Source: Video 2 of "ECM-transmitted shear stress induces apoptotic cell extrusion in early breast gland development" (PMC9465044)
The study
The authors built a magnetic device that shears ultrasoft hydrogels, and use it to test how spheroids of human MCF10A breast epithelial cells, at different stages of development, respond to cyclic shear strain transmitted through the surrounding matrix.

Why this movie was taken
It is the unstrained control for a movie of a spheroid cyclically strained at 0.2 Hz for 22 h. Cells were grown for 3 days between two layers of EHS gel (Geltrex), then prepared for shearing in the same way, in EGF-free medium, but not strained. Cells express RFP-LifeAct (red), which labels the actin cytoskeleton. There is one panel: live confocal imaging at the spheroid's equatorial plane, one image every 30 min for 22 h, at 37°C. The clock at top left shows hours and minutes. Scale bar 50 µm.

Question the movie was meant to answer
Without applied strain, what do the overall shape of an early-stage spheroid and the shape and arrangement of its cells do over 22 h?

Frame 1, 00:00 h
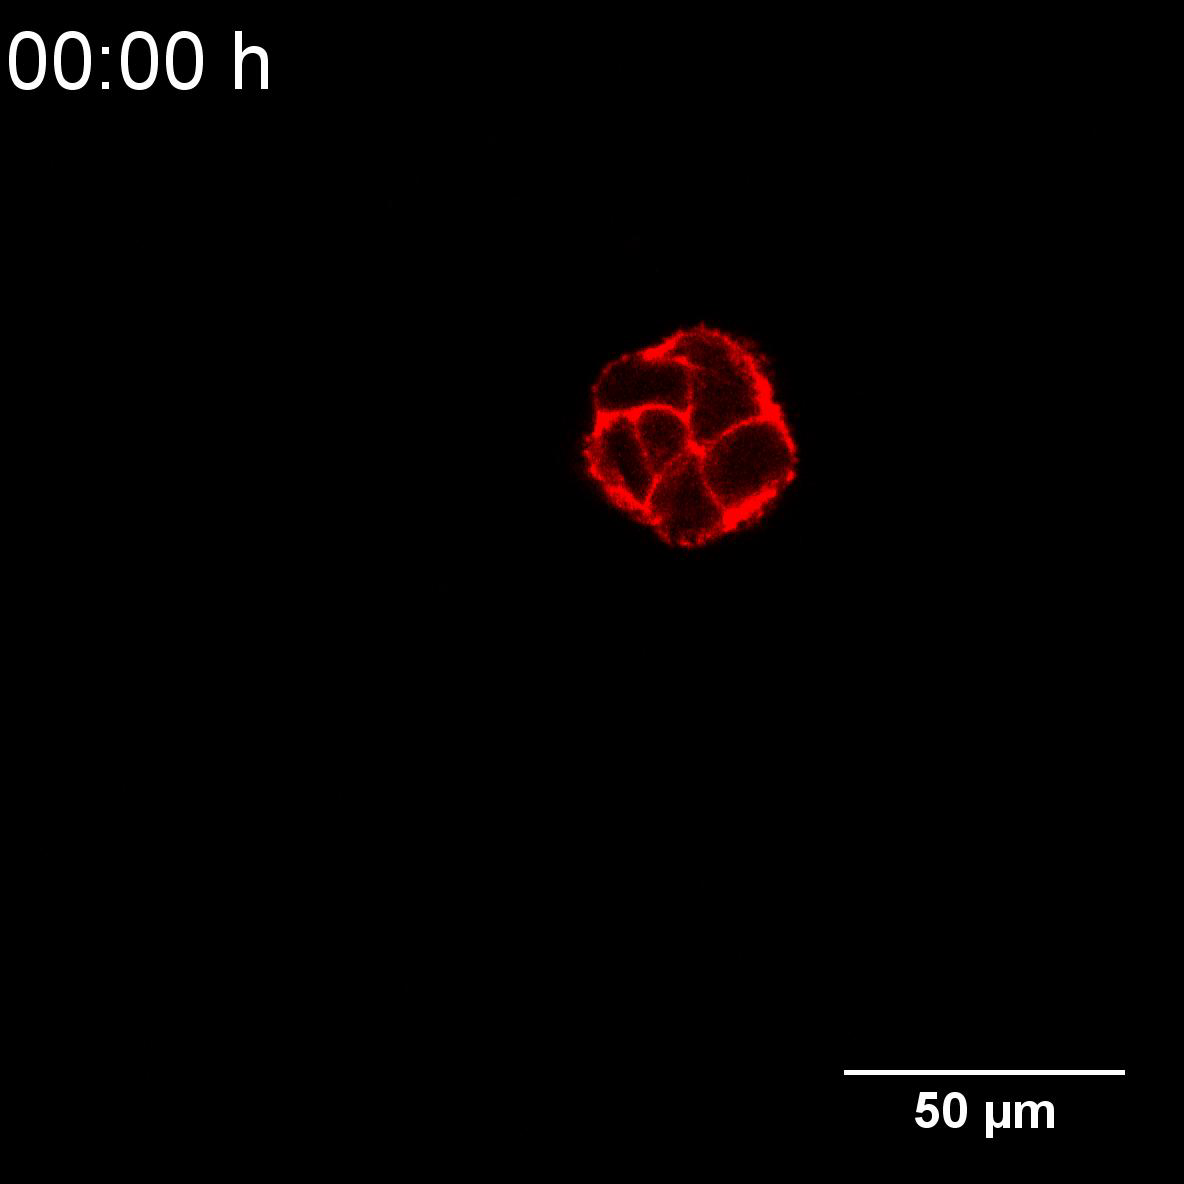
MCF10A breast epithelial cells, seeded singly in basement-membrane gel, divide and over one to two weeks normally build an acinus: a polarized outer layer anchored through integrins to laminin-rich matrix, joined by cadherin junctions, with a lumen that opens later as inner cells die. Actomyosin links these parts, tensioning the junctions and pulling on the matrix. LifeAct binds filamentous actin, so it reports cortex, junctions and protrusions but not myosin activity or force. Here the spheroid gets no imposed strain and no EGF, which normally drives proliferation and motility in these cells, so the movie tests how much its cells rearrange on their own in soft gel.

At three days the spheroid is a compact, nearly round cluster about 38 µm across, with six or so cells cut by the equatorial plane and no lumen. The cells press together along thin actin-lined contacts, several converging on an actin-rich point near the centre. F-actin is thickest where cells face the matrix, in uneven patches with a fringe of short, fine protrusions. That suggests an active basal cortex probing or gripping the gel, in a cluster not yet organized as a mature acinus. The cells vary in shape, from rounded to wedge-like, and none shows an obvious invasive extension.

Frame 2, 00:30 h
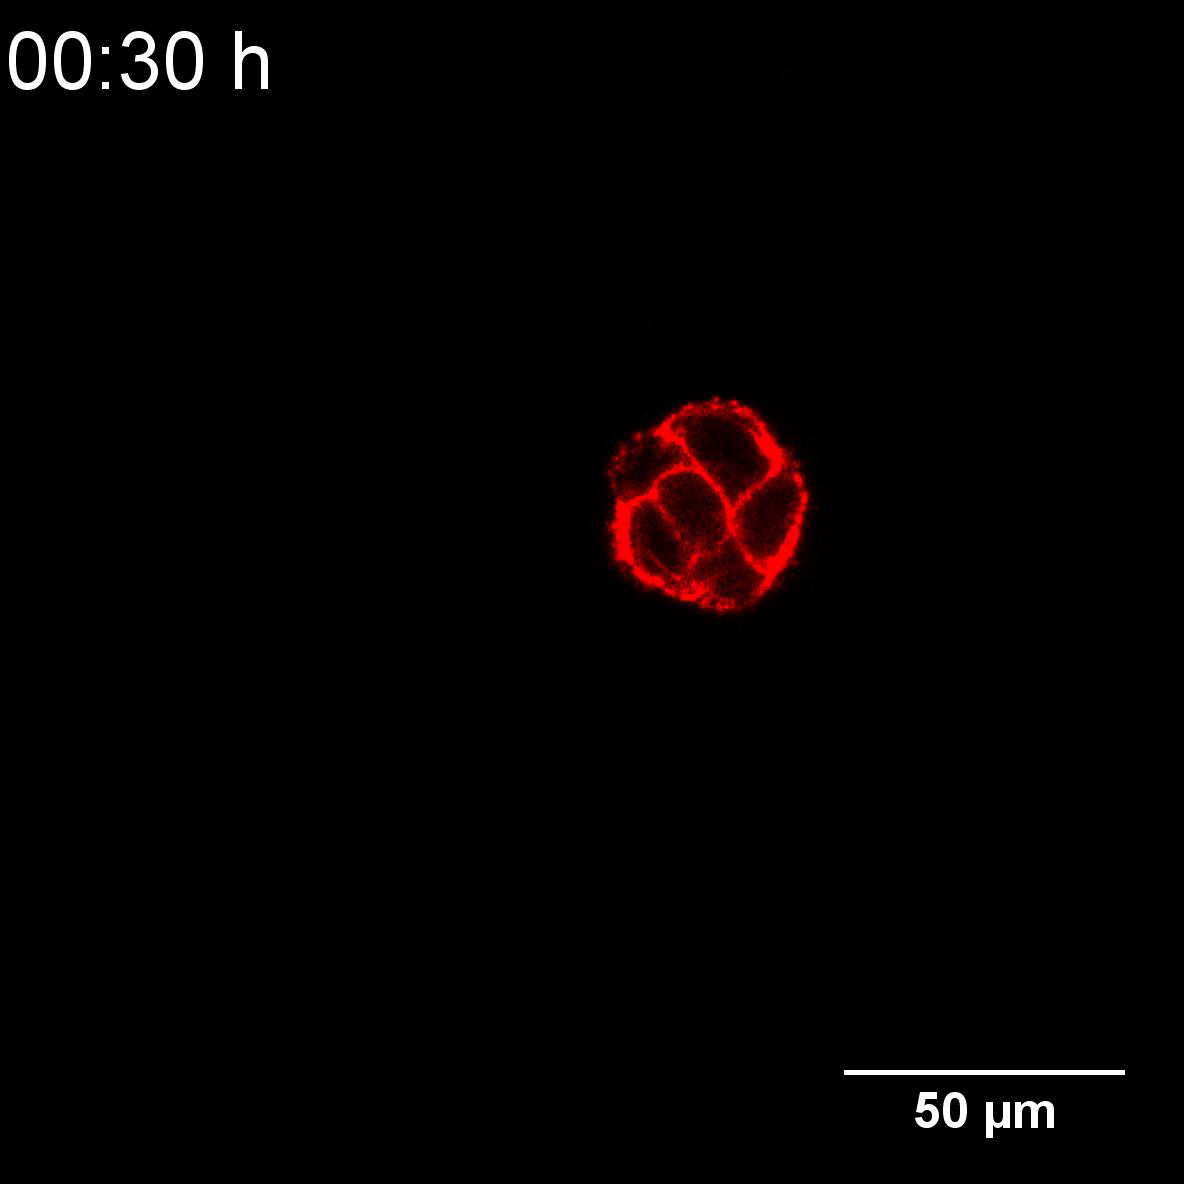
The cluster stays cohesive and has probably begun a slow turn as a group. The same six or so cells can be matched by position, and the outer ones all move counterclockwise around the centre, by roughly 10–25°, while their contacts turn about 15°. Sideways displacement or refocusing alone would not turn them together. The central cell has a larger profile and now shares a long, oblique, actin-rich contact with the upper cell. The upper-left cell has shrunk to a dim, thin-edged remnant, and the cell on the right is narrower. So the turn may be tilted out of the plane, or actomyosin may also be shortening some contacts while others lengthen, without breaking adhesion. The whole spheroid is also displaced by about 13 µm, more likely gel settling or stage drift than migration, and an accompanying focus change could mimic these changes in profile.

The basal cortex keeps its patchy F-actin and fine protrusions, with its thickest stretches redistributed along the rim. No cell divides, leaves the cluster or visibly invades the matrix, and no lumen has opened.

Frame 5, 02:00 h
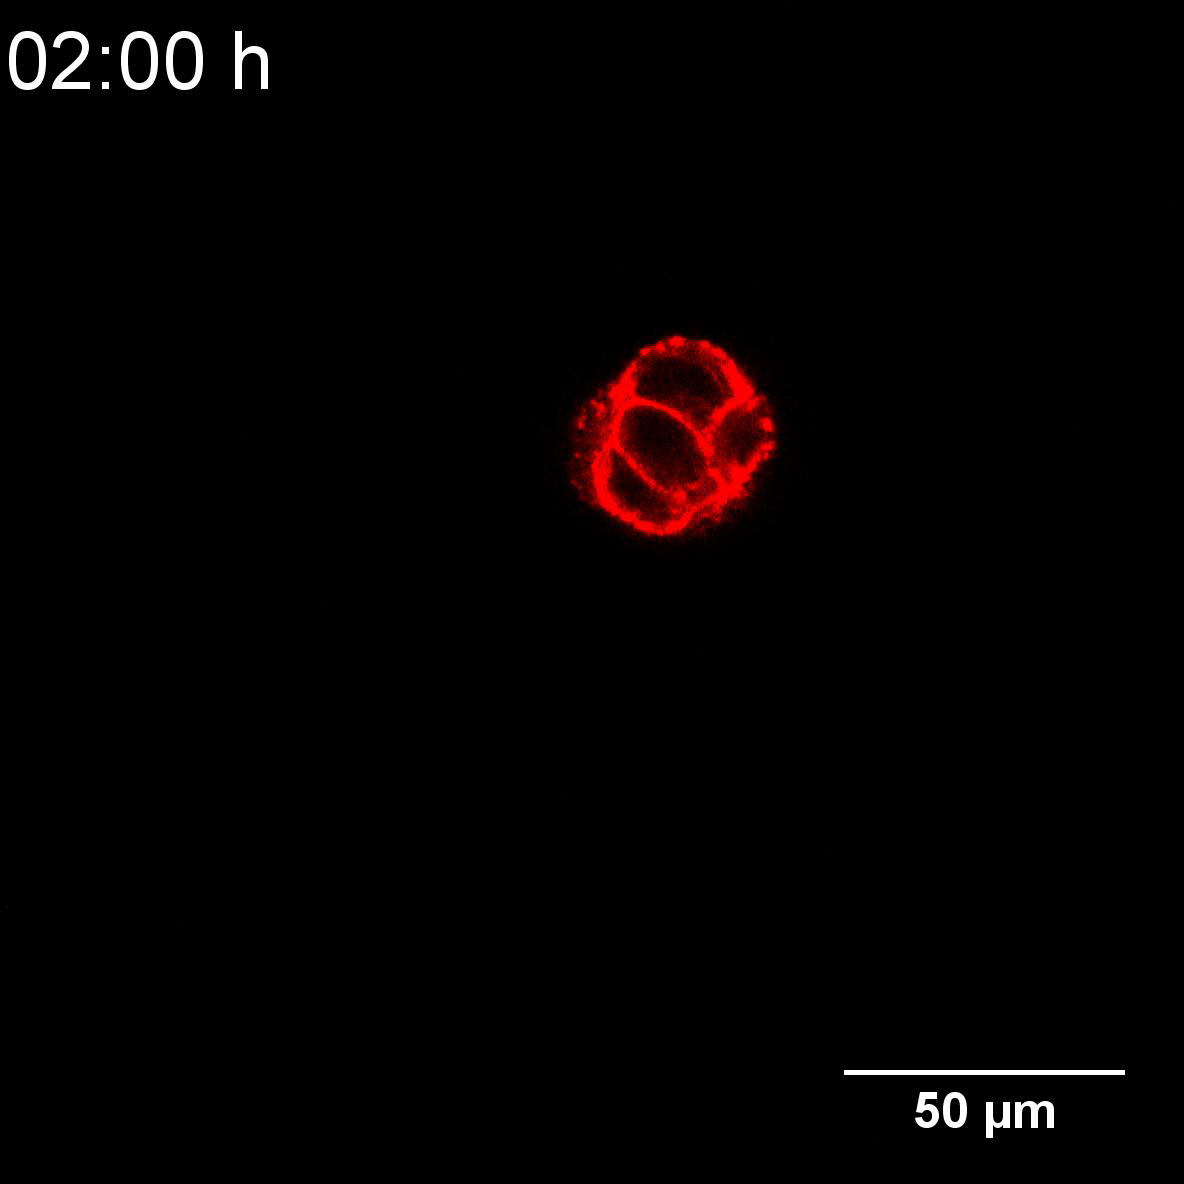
The spheroid holds its architecture for most of this interval: one central cell stays enclosed by the same neighbours, so the cadherin-based junctions probably remain intact and little neighbour exchange is needed to explain what follows. The change comes mainly in the last half hour. The central cell presents a larger, oval profile, the right-hand cell a smaller one, and the bottom cell is replaced by a diffuse, actin-rich zone. Loss or extrusion of that cell is unlikely, since no fragments or detached body appear. More probably the cluster rolled slightly or the focal plane shifted, so that its cortex is grazed obliquely. The dim upper-left cell I described as shrunken still persists, now as a speckled crescent, so it was probably also cut near its surface.

The whole cluster moves back and forth between time points, favouring gel or stage movement over directed migration. Its outline stays compact at about 36 µm, and the matrix-facing cortex is now more beaded, perhaps as microspikes or adhesion-linked actin clusters.

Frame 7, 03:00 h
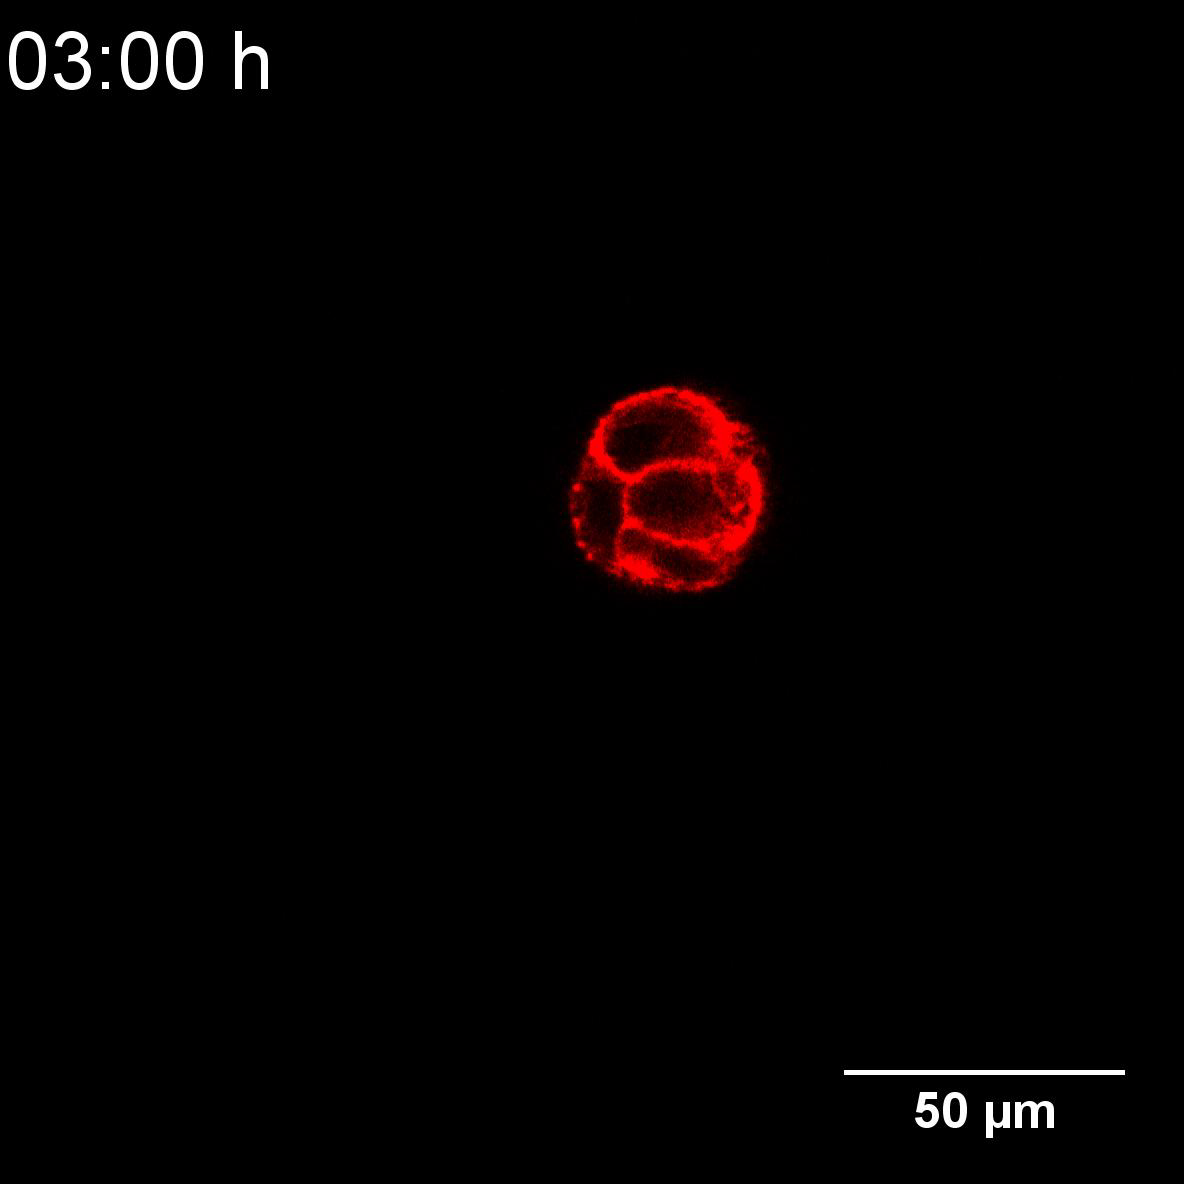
The spheroid is probably rotating as a cohesive unit. The upper cell, the lower-left cell and the left-hand crescent all shift counterclockwise around the cluster, and the contact beneath the central cell turns the same way by roughly 30–40°, in similar steps each half hour. Stage drift or refocusing alone would not turn these contacts together. The axis is probably tilted: the right-hand cell shrinks to a speckled remnant while the left-hand cell opens into a fuller profile, although a focus change could contribute.

The central cell now extends to the actin-rich cortex on the right, so the enclosure I described earlier probably reflected the plane of section rather than a true inner position. In other work, MCF10A acini rotate by cells crawling on the basement membrane while cadherin junctions and actomyosin coordinate them. A similar drive is likely here, persisting without EGF. The cluster stays compact and round, without division or invasion.

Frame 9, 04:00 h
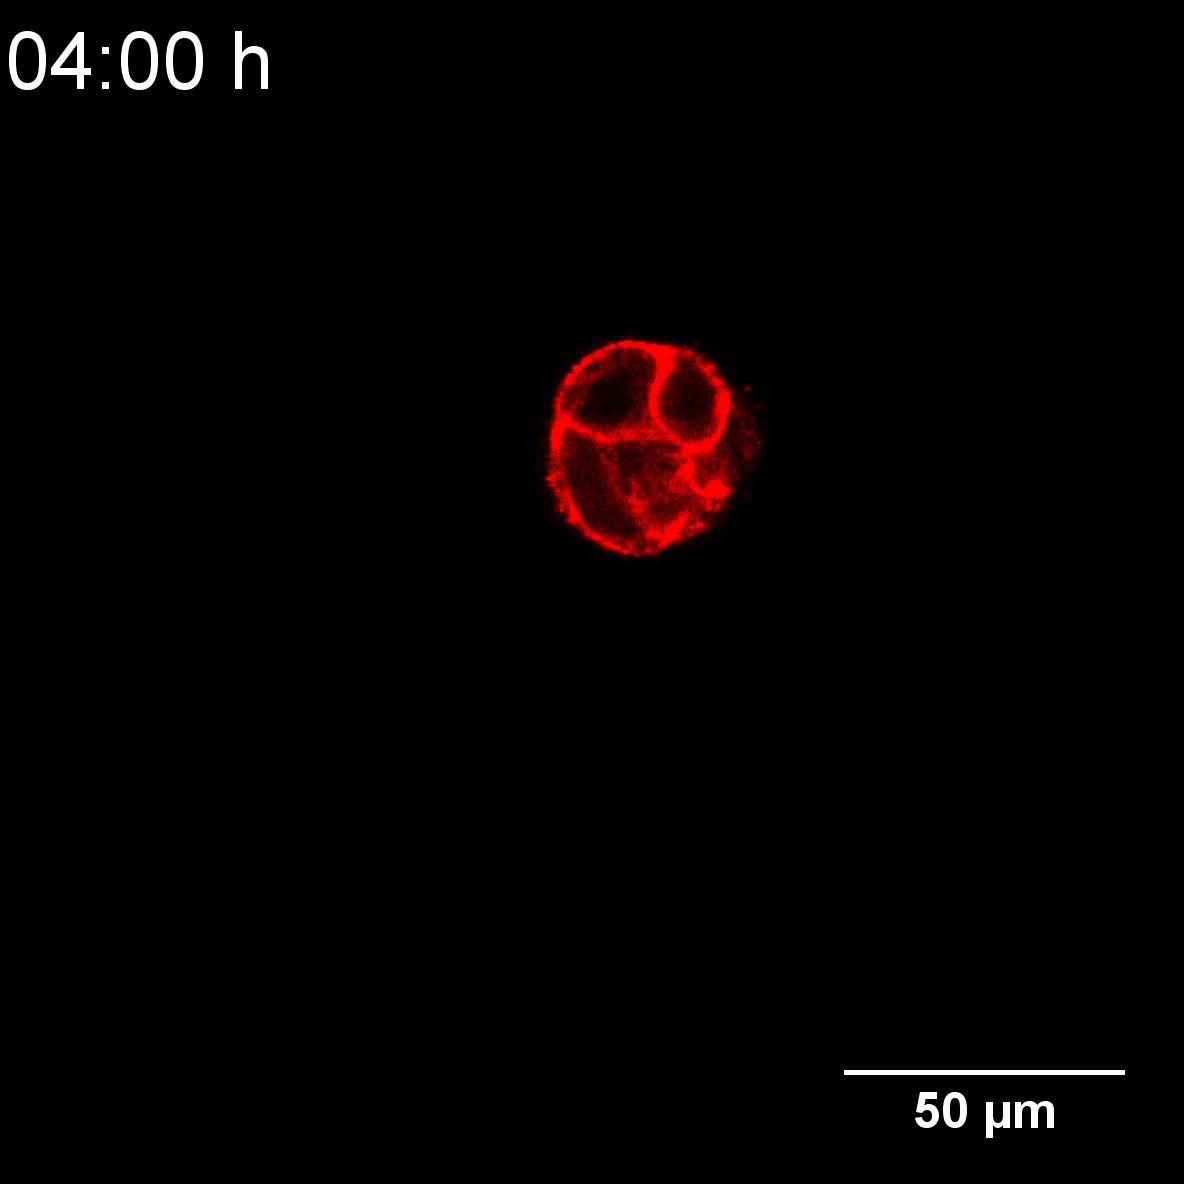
The spheroid keeps rotating as a cohesive unit, and its axis is now clearly tilted, so different cells roll through the imaged plane. In the first half hour the contact beneath the central cell swings from sloping to nearly level, and the actin-rich patch at the base moves counterclockwise. A cell then comes into view beside the upper one. By 04:00 it has a rounded, thick-edged profile, while the left-hand cell spreads across the lower left, and the central and bottom cells give way to a speckled, fibrous zone, probably cortex cut at a grazing angle. Some real neighbour sliding or a focus change could add to this.

Division of the upper cell is less likely: it keeps much of its size, and no furrow is caught, though a 30 min interval could miss one. A faint rim beyond the right edge may be a grazed cell or a small protrusion. The cluster remains about 38 µm across, with no lumen or sustained invasion.

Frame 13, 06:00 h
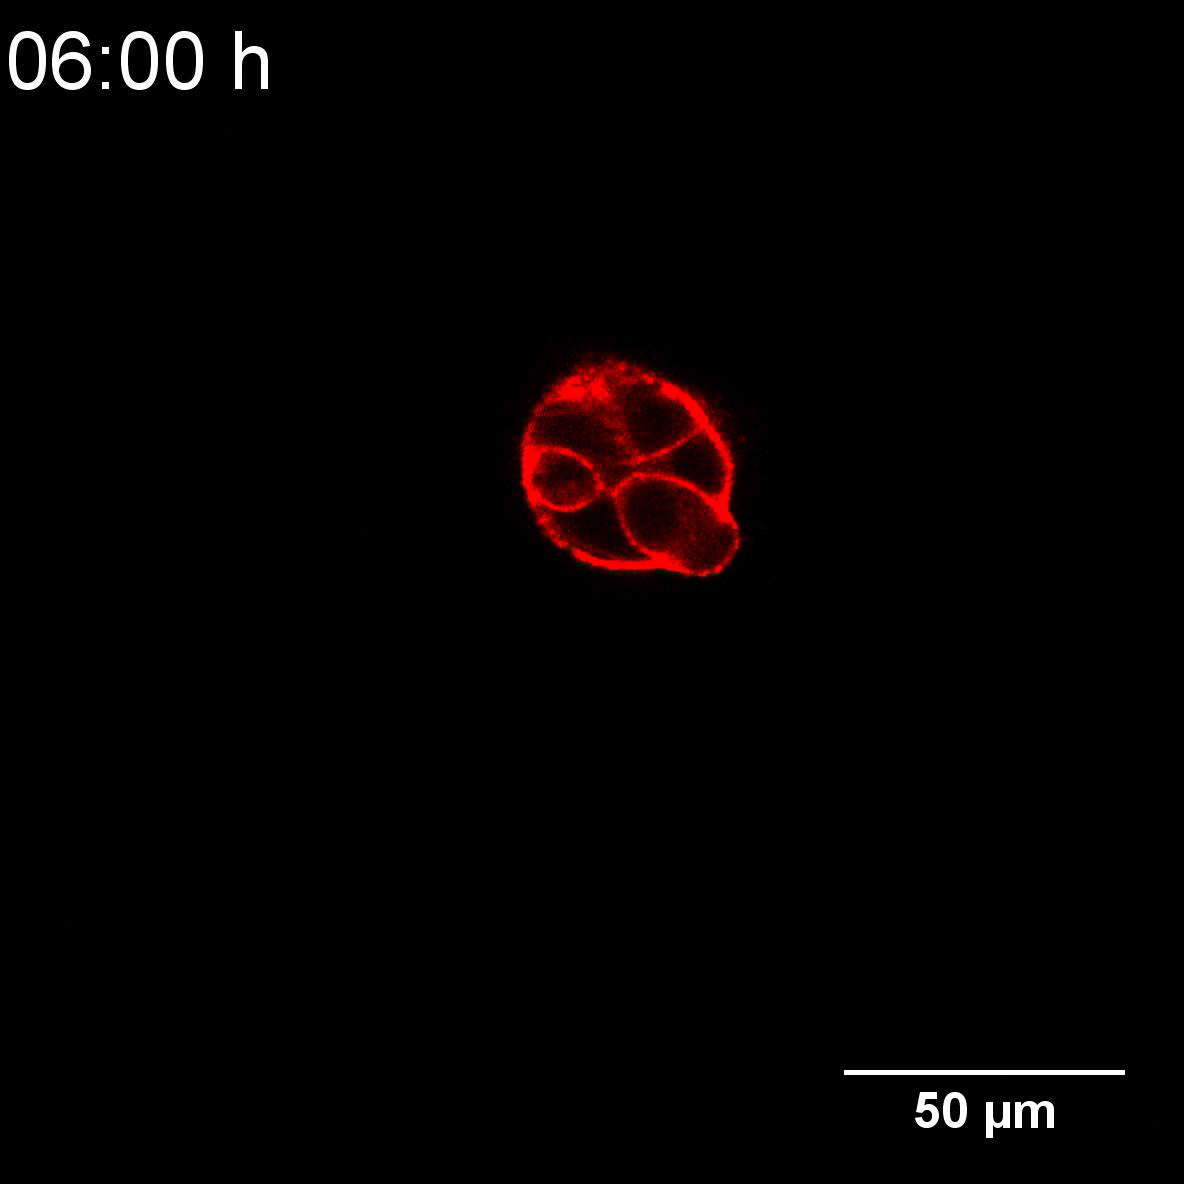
The spheroid keeps turning counterclockwise on a tilted axis. The upper-left cell moves to the left side, the oval cell at the base swings to the lower right, and cells entering from the right travel upward. The cell that fills out on the right by 04:30 suggests the faint rim seen there earlier was a grazed cell rather than a protrusion.

Cells also change shape as they turn. The left-hand cell becomes large and smoothly rounded by 05:00–05:30, then only a small round profile remains there at 06:00. It has probably rolled out of the plane; mitotic rounding and division are possible, but no furrow is seen.

At 06:00 the lower-right cell bulges about 5 µm past the outline, its thin-rimmed end emerging between thicker actin on its neighbours. Its own pressure, or squeezing by neighbours, may push it through a weakly held stretch of boundary. It remains attached, so neither extrusion nor invasion is established.

